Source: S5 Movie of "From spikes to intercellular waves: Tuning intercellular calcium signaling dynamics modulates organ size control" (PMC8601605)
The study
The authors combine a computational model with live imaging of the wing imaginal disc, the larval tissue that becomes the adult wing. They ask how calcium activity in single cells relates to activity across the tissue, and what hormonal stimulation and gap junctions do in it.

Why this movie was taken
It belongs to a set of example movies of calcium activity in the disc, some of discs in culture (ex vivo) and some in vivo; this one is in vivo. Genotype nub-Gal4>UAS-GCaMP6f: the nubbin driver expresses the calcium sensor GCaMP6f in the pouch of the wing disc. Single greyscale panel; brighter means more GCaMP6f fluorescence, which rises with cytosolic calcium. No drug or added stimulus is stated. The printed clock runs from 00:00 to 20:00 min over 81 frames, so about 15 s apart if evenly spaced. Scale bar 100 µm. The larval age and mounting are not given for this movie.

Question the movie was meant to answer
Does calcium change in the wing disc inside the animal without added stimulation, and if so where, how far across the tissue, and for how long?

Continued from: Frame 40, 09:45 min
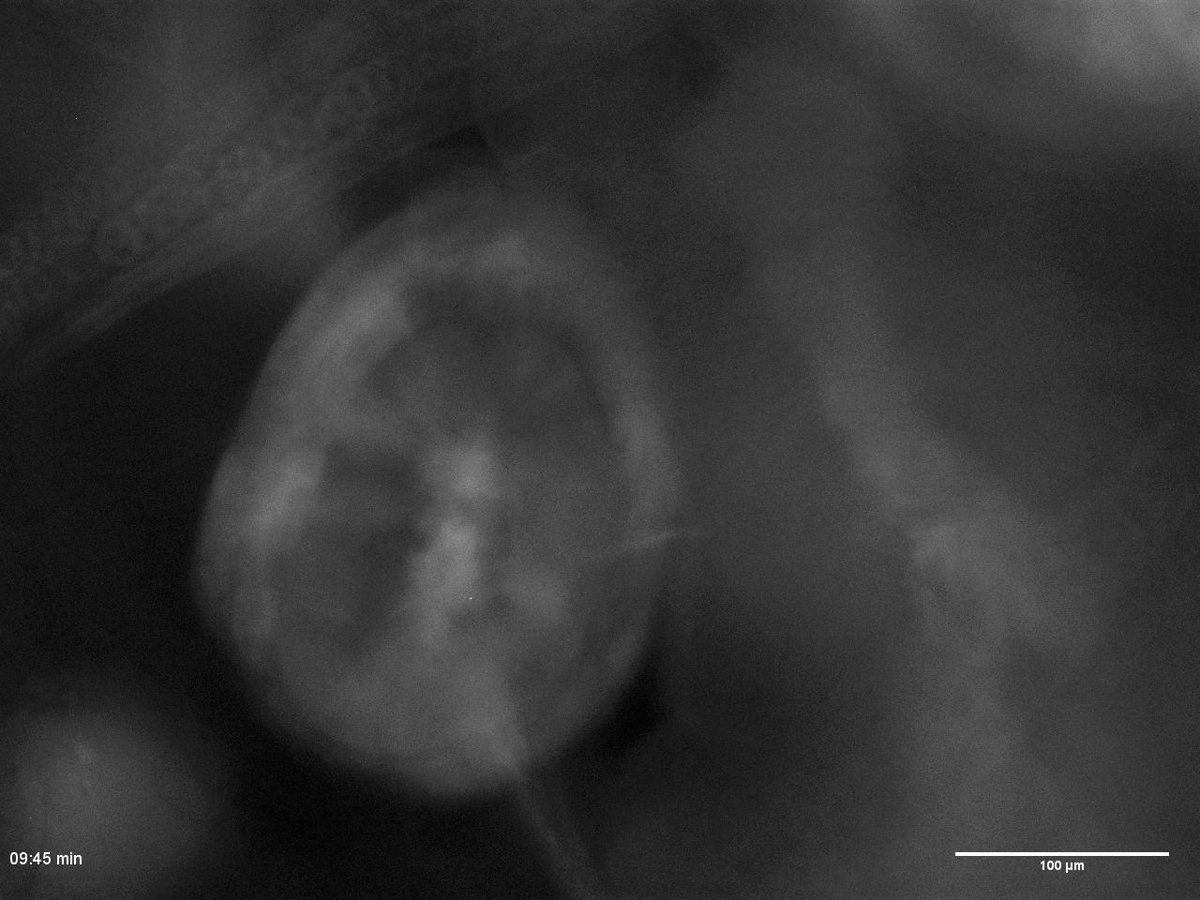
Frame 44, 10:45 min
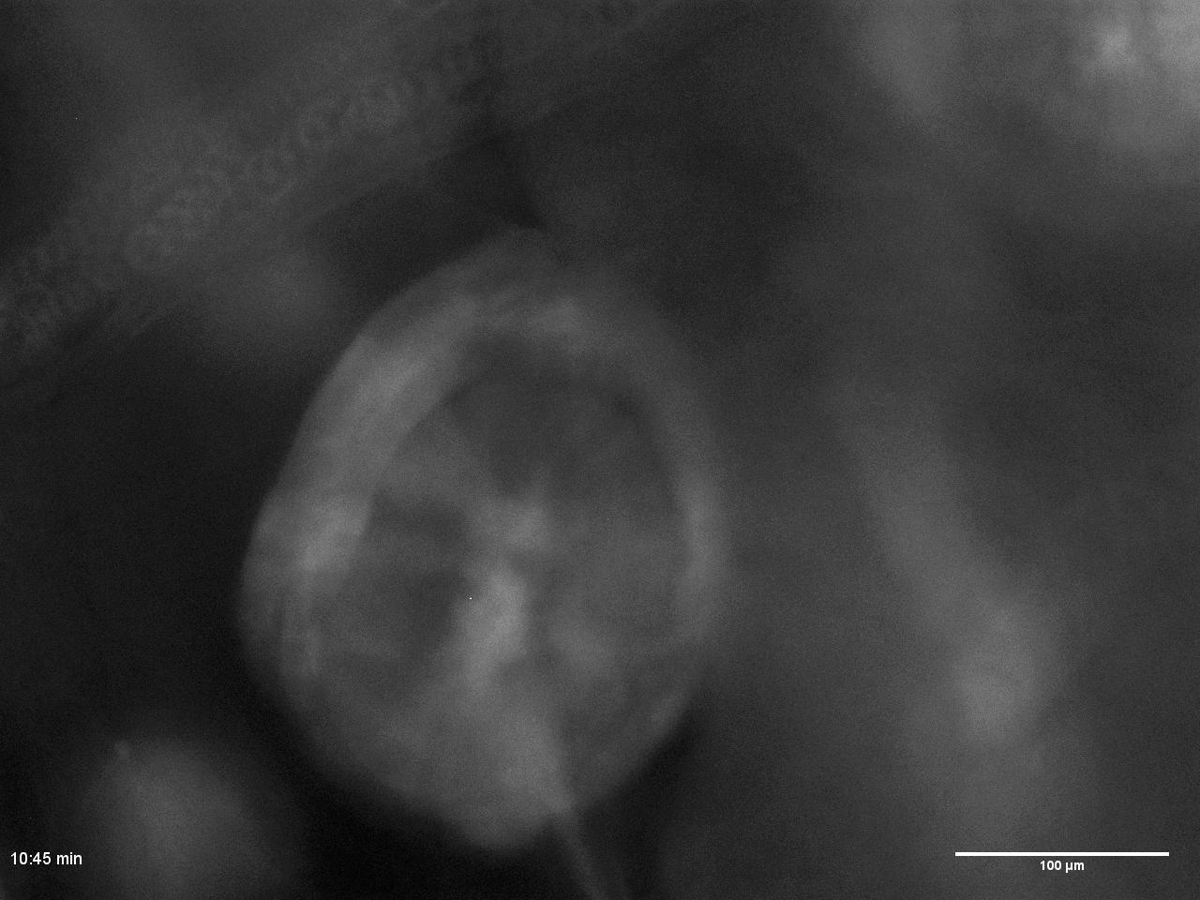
The pouch cells stay without a calcium spike or wave for this minute. Between 09:45 and 10:30 the larva moves the disc back and forth by about 20 µm, a modest shift that would have left a broad travelling front recognisable, yet the central patch, its small companion group and the bright flank keep the same layout. Resting release therefore seems to stay too small, or too brief for 15 s sampling, to recruit gap-junction-coupled neighbours. The arc on the opposite flank also stays in view from 10:00 to 10:45 despite the shifts, which suits a fold better than a brief shared calcium rise.

By 10:45 the larva has carried the disc about 30 µm. The upper group of cells in the central patch now looks dimmer and more ragged, while the lower group stays bright. Calcium could have fallen in the upper group alone, but the change coincides with the displacement, and the inner margin of the flanks also looks sharper, so a small tilt is more likely. If the upper group brightens again when the disc returns, that would favour tilt over a real fall.

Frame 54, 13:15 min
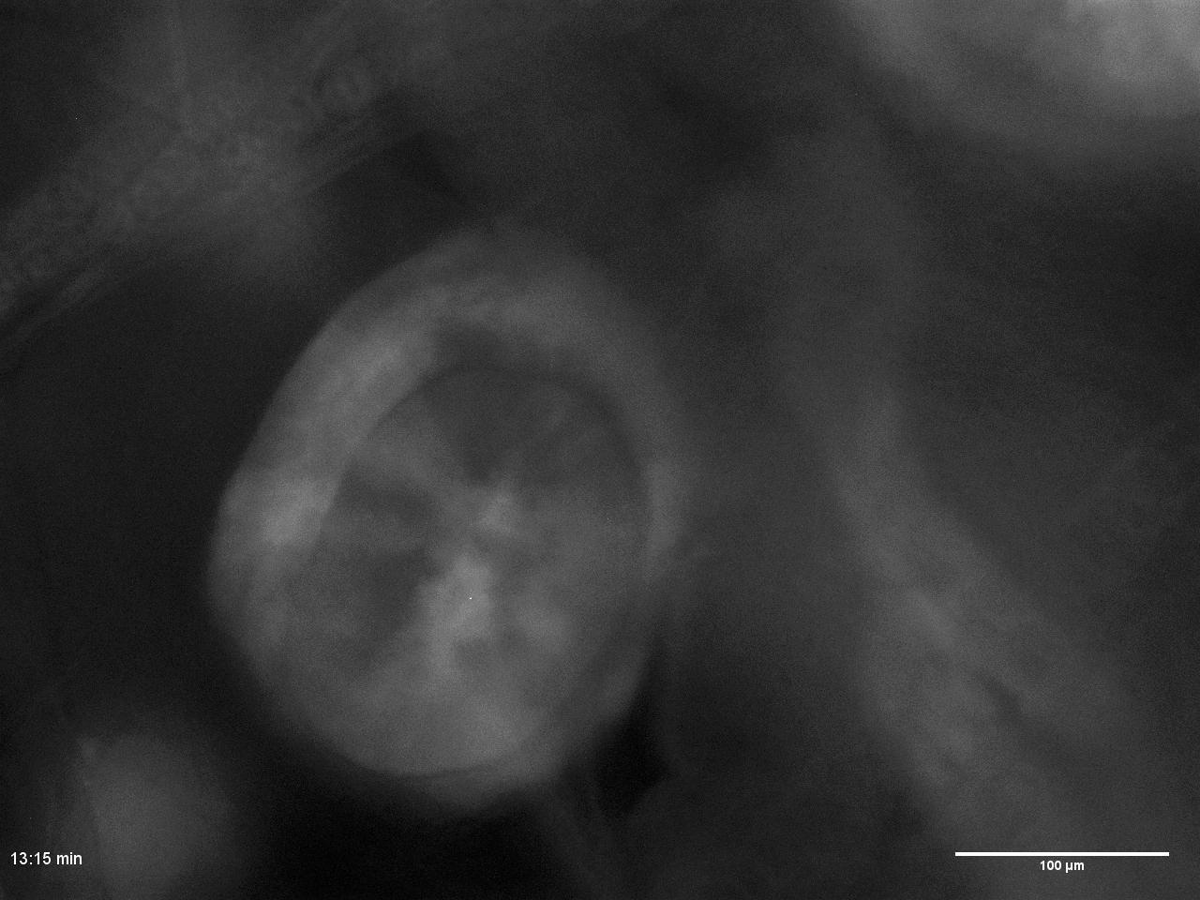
The pouch cells remain quiet: no spike like the one at 01:15–01:30 and no travelling front of raised GCaMP6f signal appears in frames 15 s apart. In cultured discs with reduced IP3 receptor, release shrinks to brief bursts in a few cells that never become waves (PMC4980486), so weak phospholipase C and IP3 receptor drive would fit this quiet sheet, but that is inference.

The upper group of cells in the central patch settles the earlier question. It is brighter and rounder by 11:15 although the disc has barely moved sideways, then blurs at 12:00 and is grainy again by 12:30, so its dimming at 10:45 was probably tilt or depth rather than falling calcium. The pouch margin near the strand sharpens and softens over the same frames.

Through all this, the two central groups, their companion and the darker sectors keep their layout, which again fits stable differences in sensor level or resting calcium. The pinpoint over the lower group stays fixed while the disc moves, so it is a camera pixel, not a flashing cell.

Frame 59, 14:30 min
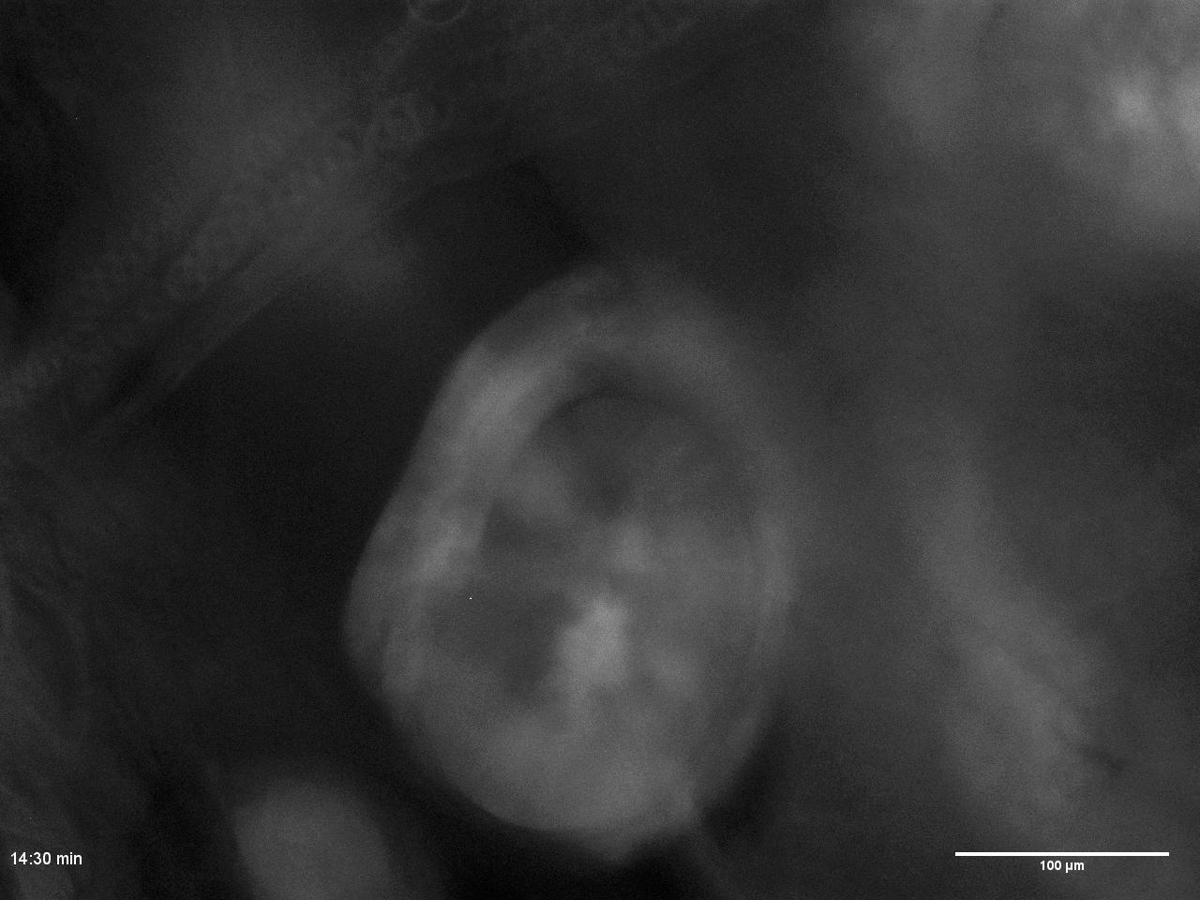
The pouch cells stay quiet: no GCaMP6f spike like the one at 01:15–01:30 and no spreading front appears in this stretch, sampled every 15 s. The disc shifts only about 20 µm back and forth until 14:15, so a tissue-wide wave should have been recognisable. From other work, gap junctions carry a wave only when enough neighbours hold sufficient IP3, so junctions alone would not make this resting sheet active.

By 14:30 the larva has displaced the disc about 65 µm, nearly all in the last 15 s, and the long bright flank looks slightly dented, probably through tilt or pressure from nearby organs. The upper central group dims while the lower group stays bright and compact, as at 10:45 after a similar displacement. That recurrence further favours tilt over a selective calcium fall. The layout of both groups and the darker sectors survives, again fitting lasting differences in sensor level or resting calcium.

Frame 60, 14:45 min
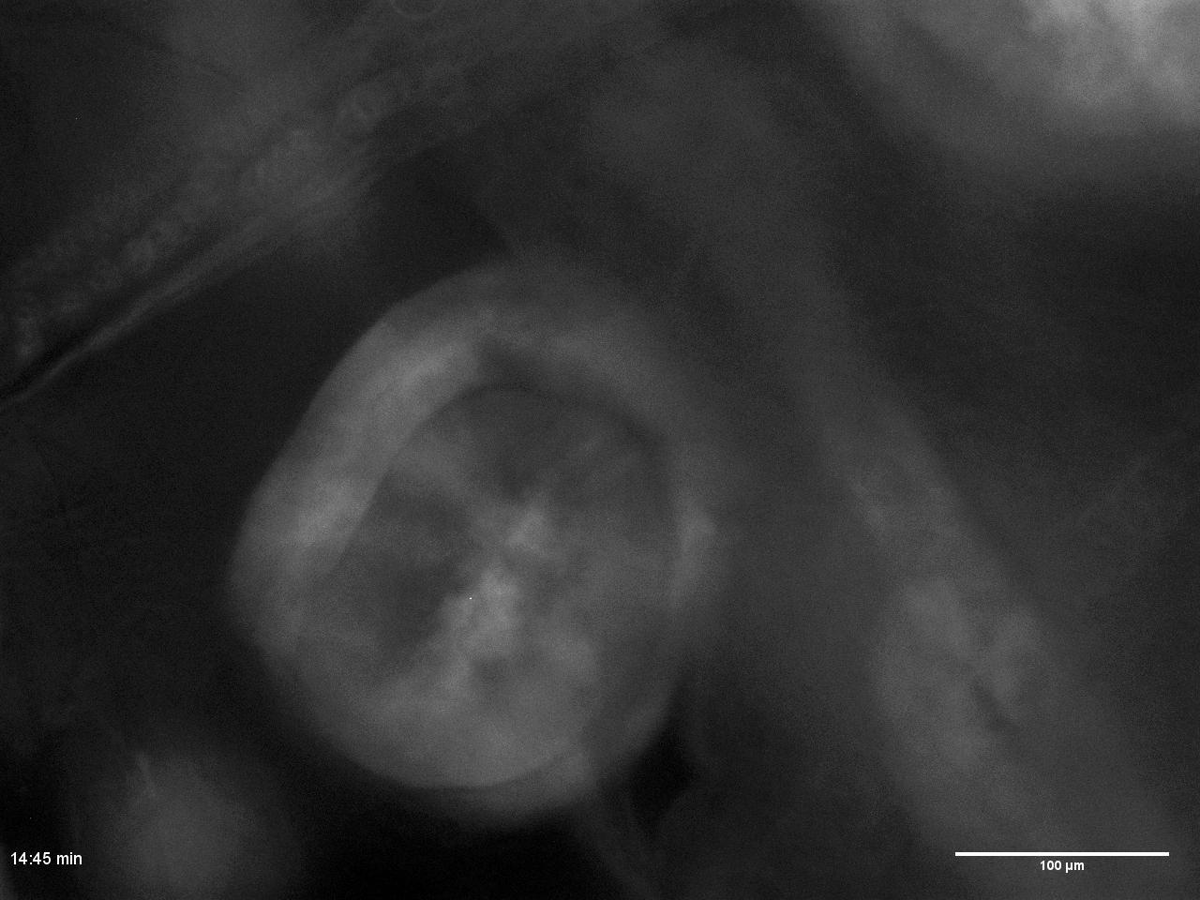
The pouch cells show no new calcium spike and no spreading front; the larva has swung the disc about 50 µm in 15 s, probably back toward where it lay before the last displacement. With that move the upper central group becomes compact and distinct again, and the lower group goes from smooth to grainy. This is what tilt or depth predicts, so a selective calcium fall at 14:30 now looks unlikely, although a 15 s recovery cannot be strictly excluded.

An arc roughly 40 µm long on the flank opposite the long bright band also stands out again. Cells there could have released calcium together, but like the arcs at 06:15 and 08:30 it appears with a displacement, so a fold turning into view is the better reading. The dent in the long flank has gone, so it was a passing effect of tilt or pressure, not lasting reshaping of the epithelium.

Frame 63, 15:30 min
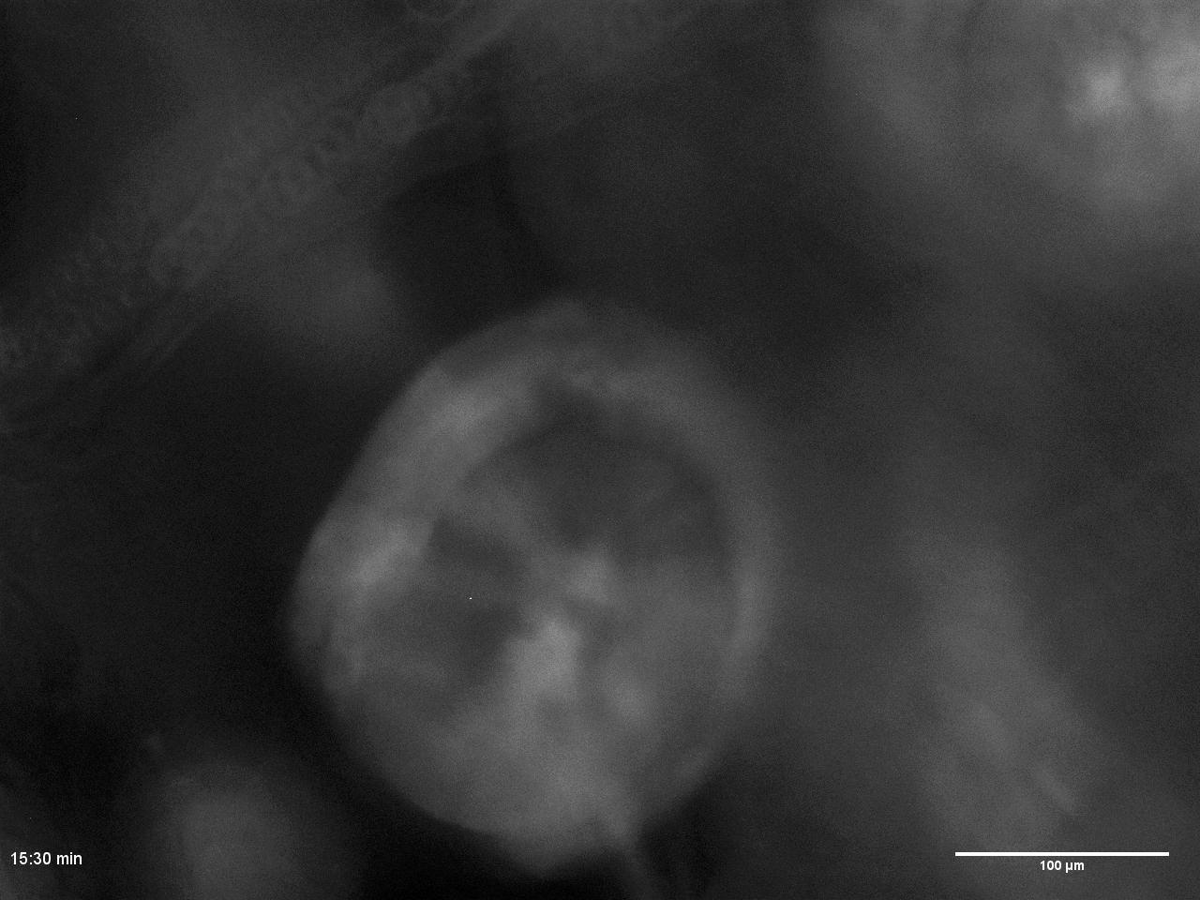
The pouch cells stay quiet again, with no GCaMP6f spike like the one at 01:15-01:30 and no front crossing the sheet. From 14:45 to 15:15 the larva barely shifts the disc sideways, so a broad gap-junction-carried wave should have been recognisable; instead the central groups and darker sectors keep their layout.

The arc on the flank opposite the long bright band fades over this still period, which earlier notes set as better evidence for calcium. A small group of flank cells could therefore have been ending a shared calcium rise. However, neighbouring organs keep sliding and the pouch margin softens by 15:15, so a depth change or slight roll remains at least as likely.

By 15:30 the larva has carried the disc about 35 µm. The central groups turn smoother, the companion group beside the lower one stands out, and the opposite flank becomes a continuous rim. These changes arrive together with the displacement, so they probably reflect tilt, with no sign that the cells reshaped or released calcium.

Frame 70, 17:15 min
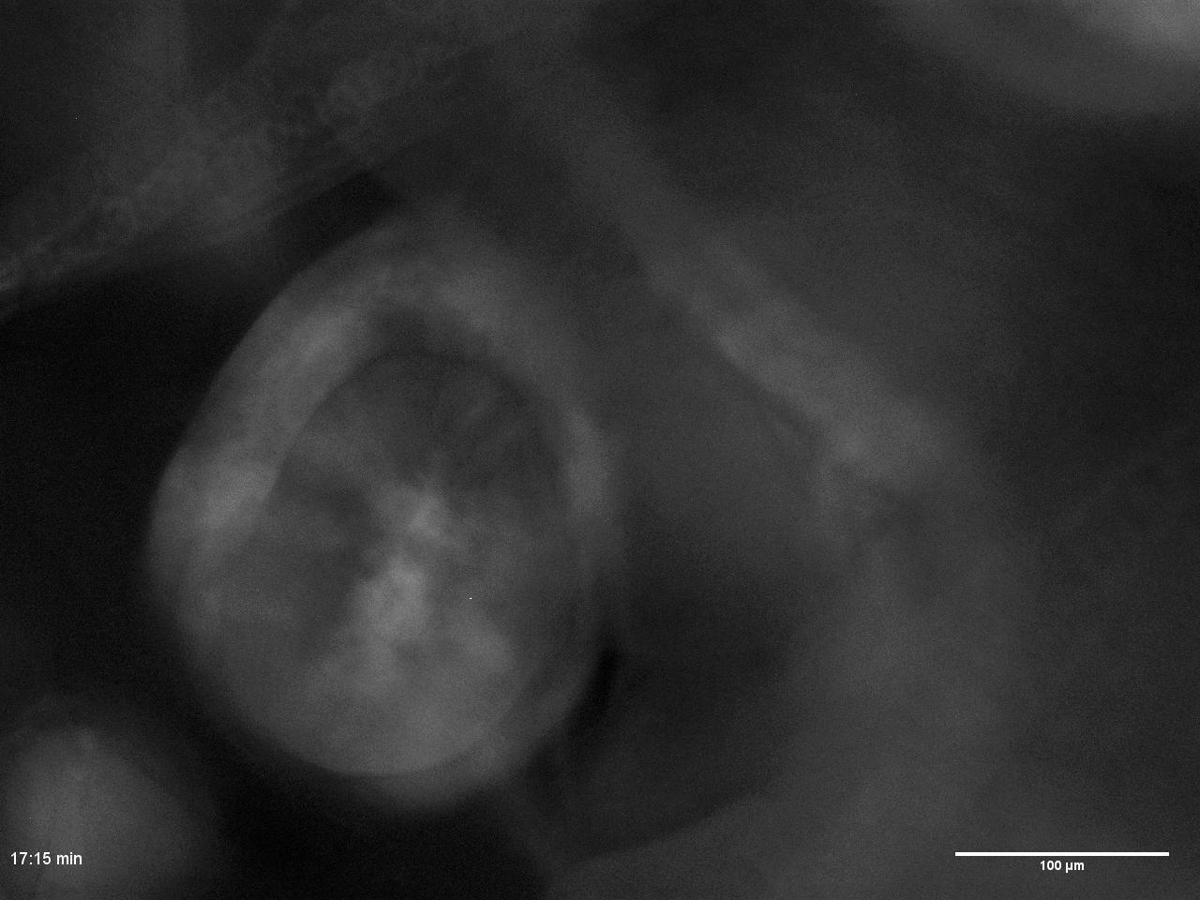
The pouch cells remain without a clear calcium spike or travelling front in frames 15 s apart. The larva moves the disc only modestly until 17:00, and the same central groups and darker sectors persist, so no broad gap-junction-carried response is developing even after 17 minutes. The central cells look grainy at 16:00–16:30, smooth and wider in the upper group at 17:00, and grainy again at 17:15, which fits depth or tilt better than a calcium rise and fall.

The flank arc opposite the long bright band brightens at 17:00 after a shift of only about 15 µm, then dims. Those cells could have shared a brief calcium rise, but the arc's earlier dependence on position favours a fold again.

By 17:15 the disc has been carried about 60 µm in 15 s while an elongated neighbouring organ slides relative to it. Body movement is thus displacing organs independently, without visibly triggering calcium release in the pouch.

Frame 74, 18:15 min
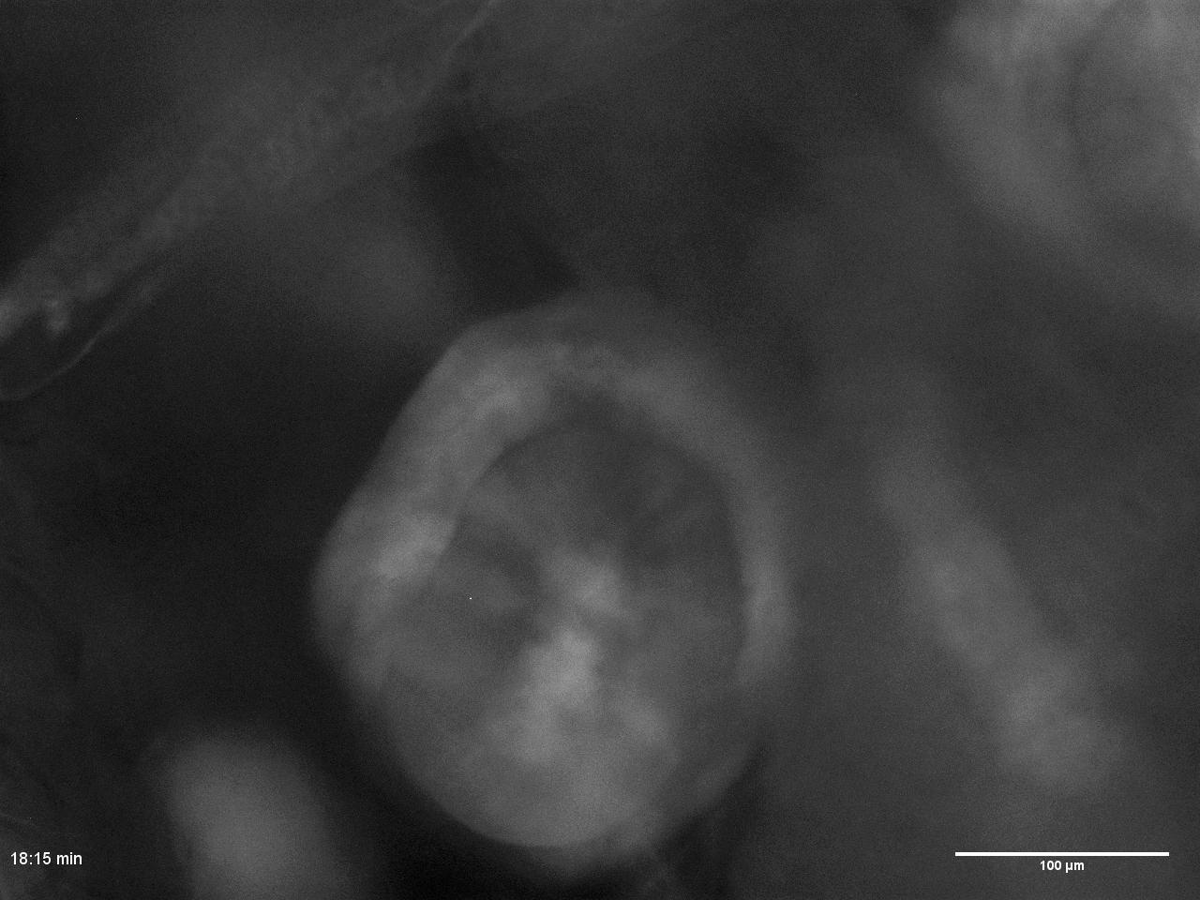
The pouch cells still show no clear calcium spike or wave, so release remains too small or too brief to recruit gap-junction-coupled neighbours. From 17:15 to 17:45 the larva moves the disc only about 6 µm, and the two central groups, their companion and the darker sectors keep their layout while a travelling front would have been easy to follow. A faint streak under 10 µm long in a dark sector at 18:00 could be a one-cell flash. It is much weaker than the 01:15–01:30 spike, though, and similar streaks are visible there at 17:15, so a fibre or fine tissue texture coming into focus is likelier.

The arc on the opposite flank brightens by about a third between 17:15 and 17:45, while the disc hardly moves sideways, so a shared calcium rise in those cells cannot be excluded. It then stays bright as the larva carries the disc about 20 µm by 18:00 and another 65 µm by 18:15, and no front enters the pouch. A slow roll or depth change of a fold, as at 15:30, seems at least as likely. The distant body across from the pouch now shows curved folds, supporting the earlier idea that it is another disc.

